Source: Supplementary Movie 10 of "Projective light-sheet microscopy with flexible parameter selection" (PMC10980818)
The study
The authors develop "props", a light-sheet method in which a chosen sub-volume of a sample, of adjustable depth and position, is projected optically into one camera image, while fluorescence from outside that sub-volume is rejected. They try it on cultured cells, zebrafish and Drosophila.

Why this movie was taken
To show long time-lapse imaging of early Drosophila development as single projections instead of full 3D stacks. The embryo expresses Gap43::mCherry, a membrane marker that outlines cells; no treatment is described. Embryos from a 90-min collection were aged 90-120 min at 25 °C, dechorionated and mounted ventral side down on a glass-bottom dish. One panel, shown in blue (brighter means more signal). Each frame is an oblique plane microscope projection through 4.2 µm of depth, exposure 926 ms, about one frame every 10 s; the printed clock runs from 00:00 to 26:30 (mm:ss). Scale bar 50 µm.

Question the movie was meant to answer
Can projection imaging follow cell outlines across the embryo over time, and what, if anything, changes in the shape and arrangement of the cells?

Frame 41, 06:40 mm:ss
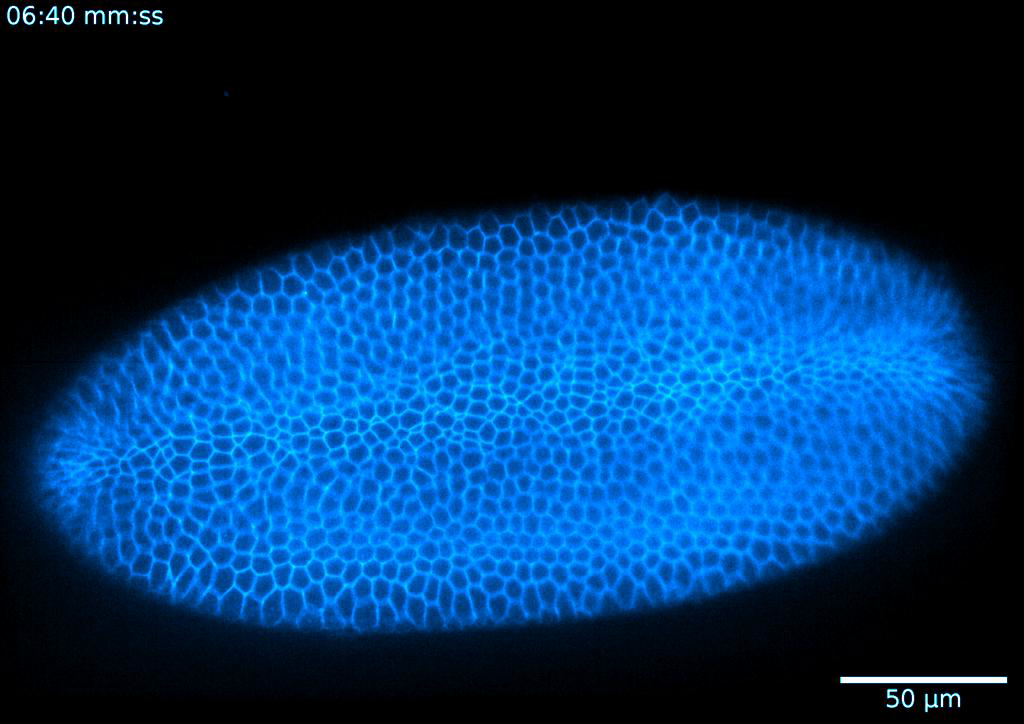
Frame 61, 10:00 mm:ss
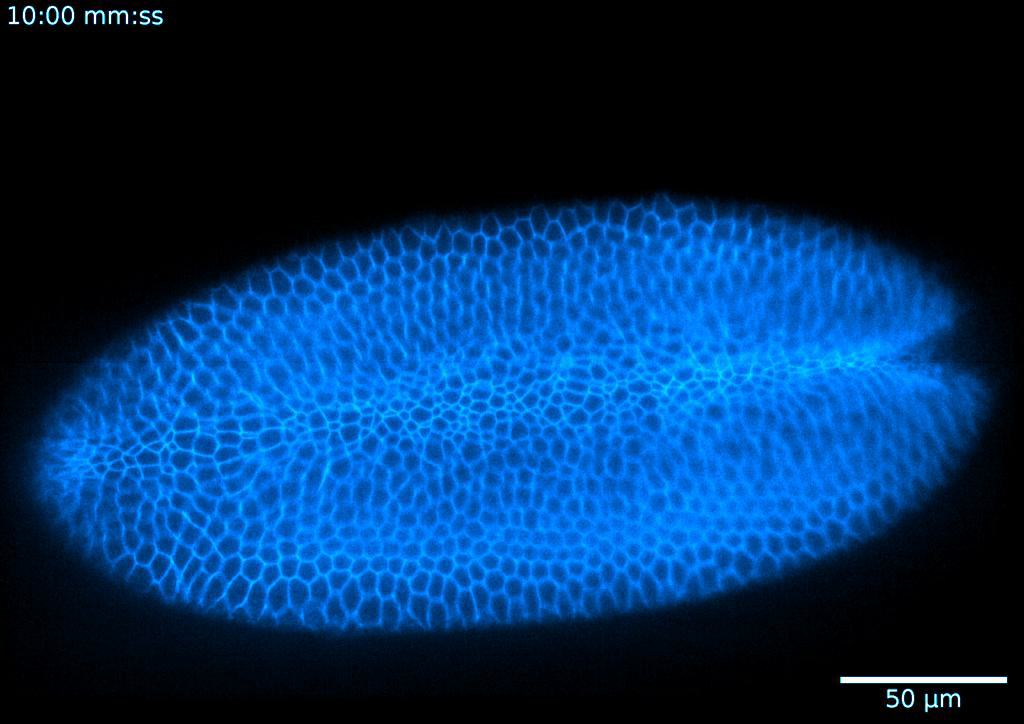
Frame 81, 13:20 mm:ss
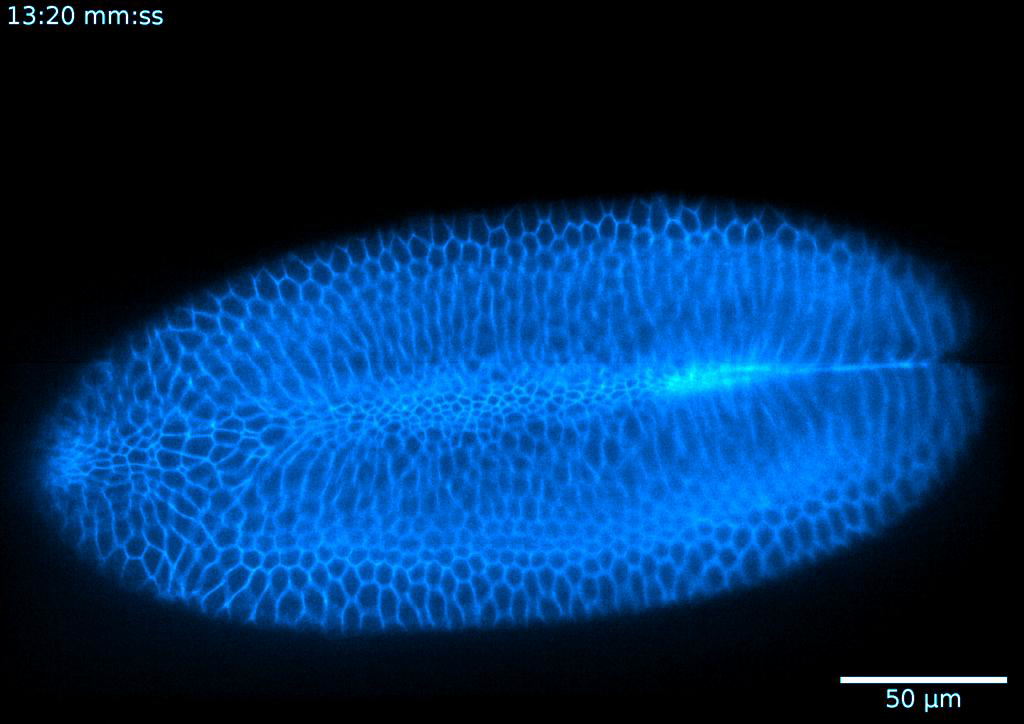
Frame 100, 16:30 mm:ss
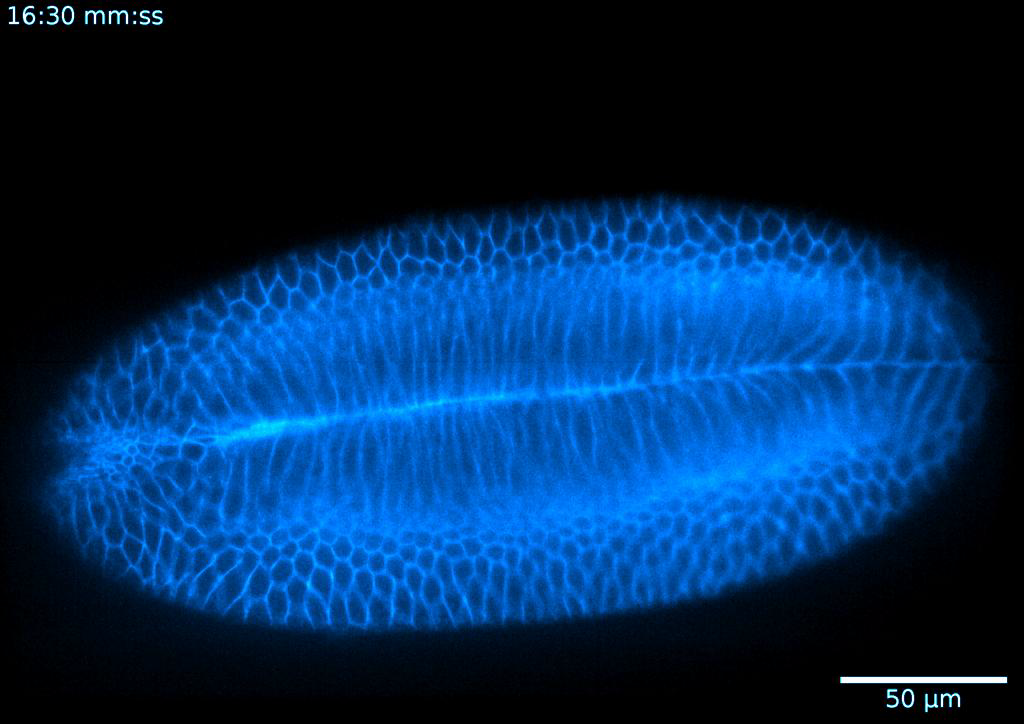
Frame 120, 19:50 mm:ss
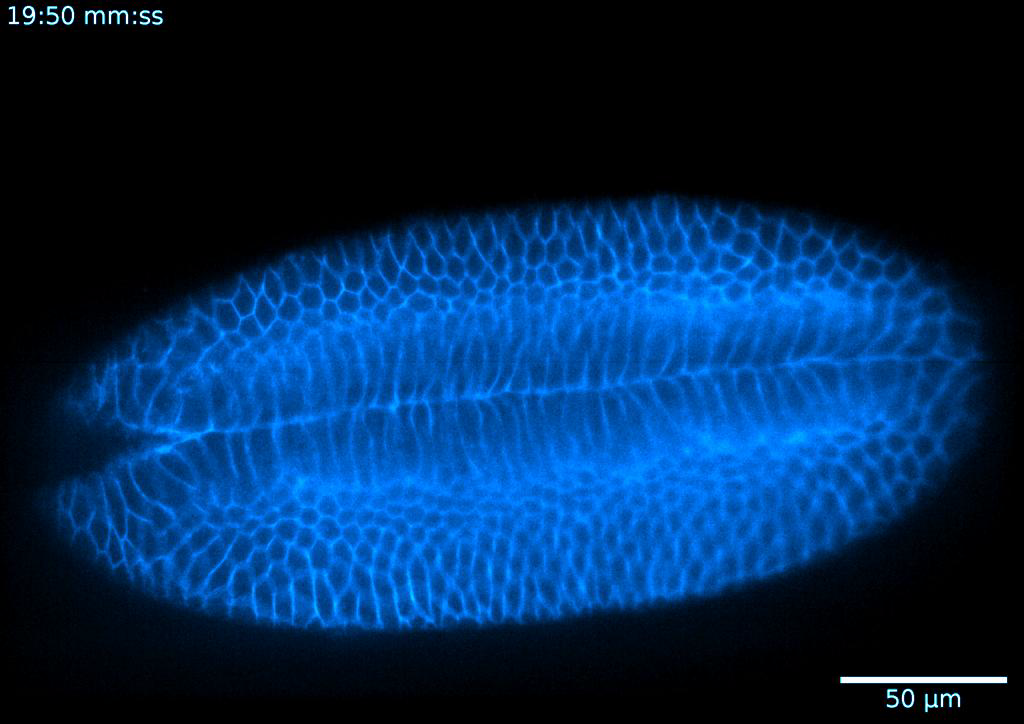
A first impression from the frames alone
The fold front creeps, then sweeps through mid-trunk in about a minute. Seen: the front of intense Gap43 signal advances slowly until about frame 82. Between frames 87 and 93 it lights up nearly the whole remaining mid-trunk strip, then slows near the larger cells at the far end. Earlier estimates were about 0.4 and then 1.3 µm/s. Just before the sweep, the strip ahead becomes narrower and more even. Established: ventral furrow formation has a slow constriction phase followed by rapid internalisation. Inference: a strip held near threshold may buckle almost together, with a phase delay that looks like a travelling front, rather than a signal relayed cell to cell. The two ideas predict different responses to a barrier.

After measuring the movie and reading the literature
Fly furrow's bright front speeds up mid-trunk
As a fly embryo folds its belly inward, a bright line creeps, races through mid-trunk and slows again in both embryos filmed, but the line probably marks where the sinking fold floor crosses a thin imaging slice, so its speed is not simply the speed of folding.

What decides this finding, groove depth along the axis over time, cannot be measured in a single flat slab. The proposed laser cut cannot be made either. So the cause of the sweep stays untested.

In gastrulating flies a strip of belly cells constricts its outer faces and sinks inward. Here the membrane signal at the strip lights up as a front that creeps at 0.41-0.49 µm/s, crosses about 70 µm of mid-trunk at 1.25-1.40 µm/s, then slows to 0.39-0.40 µm/s. It is not a splice or display step. The brightness order repeats in the one other furrowing embryo, labelled with myosin: slow, 0.87-1.01, then 0.28-0.33 µm/s, though a single curved fit was no better than a line there. So 2 of 2 embryos. The strip narrows, but 'more even' failed.

What does the front mark? A flat slice cuts only a cap of the curved embryo. In the paper's one volumetric embryo the groove floor is a continuous ribbon, flat on one side and rising on the other, and a thin slab of that stack is brightest at one place along it. In our movie the signal is transient, and a weaker limb enters from the opposite end. The front is therefore best read as the floor crossing the slab. How much of its changing speed is slope, and how much real timing, is close to even.

Evidence splits. Flanking cells move before the front at 8 of 8 mid-trunk positions. In the first stretch they are less spread in time than the front (7-9 against 14 frames), so brightness exaggerates the creep. Against slope alone, flank motion in this embryo is also quick across mid-trunk and slow at the head side. I first read mid-trunk flank motion as near-unison; baseline subtraction showed it is as sequenced as the front, and I withdraw that. In the myosin embryo flank motion shows no matching acceleration.

The reader's near-together buckling is thus neither shown nor excluded. A relay is disfavoured mainly by publications: no wave of myosin or constriction, and sequential arrival at one absolute depth (PMC9187723); neighbouring regions furrowing beside a locally blocked one (PMC4846315). Bistability is known (PMC8896829). The source paper shows the movie and the 3D views without measuring a front. What remains new is a descriptive speed measurement in two embryos.

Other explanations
(a) Real head-tail differences in folding time, for example embryo-scale buckling or late folding of the larger head-side cells, are the main cause of the speed change: about 40%. FOR: main-movie flank motion, fast in 8 positions and slow in the last 5; unconstricted outlines at 45-70 µm; abrupt furrowing in PMC9187723. AGAINST: early creep exaggerated in brightness; Movie 4 flank speeds at thresholds 4-6 are 0.60-0.76 then 0.65-0.70 µm/s, no acceleration, and after baseline subtraction mid-trunk is slower than the first stretch (0.23-0.80 vs 1.84).
(b) Cell-to-cell relay: about 5%. AGAINST: a limb also enters from the far end; flanks move before the front at 8 of 8 mid-trunk positions; published constriction is not a wave (PMC9187723); in PMC4846315 locally blocked embryos still furrowed in neighbouring axial regions. Not tested here; ordered flank timing alone would be compatible.
(c) Bleaching, saturation, splices, focus jump: about 3%; checks.

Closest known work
PMC9187723 (opened; text only) is nearest: furrow propagates along the axis and forms abruptly, the midline flattens, positions sequentially reach the same absolute depth, myosin and constriction are not a wave; n = 6 embryos in 3D. Differs: it starts in the middle and moves to both poles; here the slab front starts at one image end and a weak limb at the other. That a fixed slab can reverse apparent direction is my inference.
PMC4846315 (opened): slow constriction, then faster internalisation from about 6 min with lateral cells moving as a cohort; where bilateral cauterisation stopped deepening, neighbouring axial regions furrowed. Its barrier was lateral, not across the strip.
PMC8896829 (opened): mechanical bistability; no head-tail front found in the passages read.
PMC7054018 (opened): review; no such front in the passages read.
PMC9081377 (abstract only): lateral ectoderm.
Left as new: only the three-part slab-front speeds in two embryos, a measurement whose biological meaning is unresolved.

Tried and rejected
- My own first reading that trunk closure starts in near-unison, unlike the front: withdrawn. After baseline subtraction it spans as many frames as the front.
- Flank motion as a repeat in Movie 4: failed. In 0 of 5 first-stretch positions does it precede the front; in mid-trunk 9 of 9 precede at 3 µm/min but 6, 4 and 0 of 9 at 4, 5 and 6; head-side positions mostly never cross threshold (2, 0, 0, 0 of 5). The label differs (myosin rises with constriction), so an early lead of brightness there may be label, not depth.
- At 45-95 µm in the main movie the flank lead vanishes at the highest threshold (2 of 5 earlier).
- Cell-area segmentation for evenness: over-splits cells.
- Peak closure rate as a clock: broad, partly after closing.
- Slab thickness divided by signal duration as sinking rate (2-3 µm/min): only a rough lower bound.
- Single cubic for Movie 4: not preferred.
- Image ends as poles: rejected; visible outline under 310 µm against about 500 µm (established embryo length).

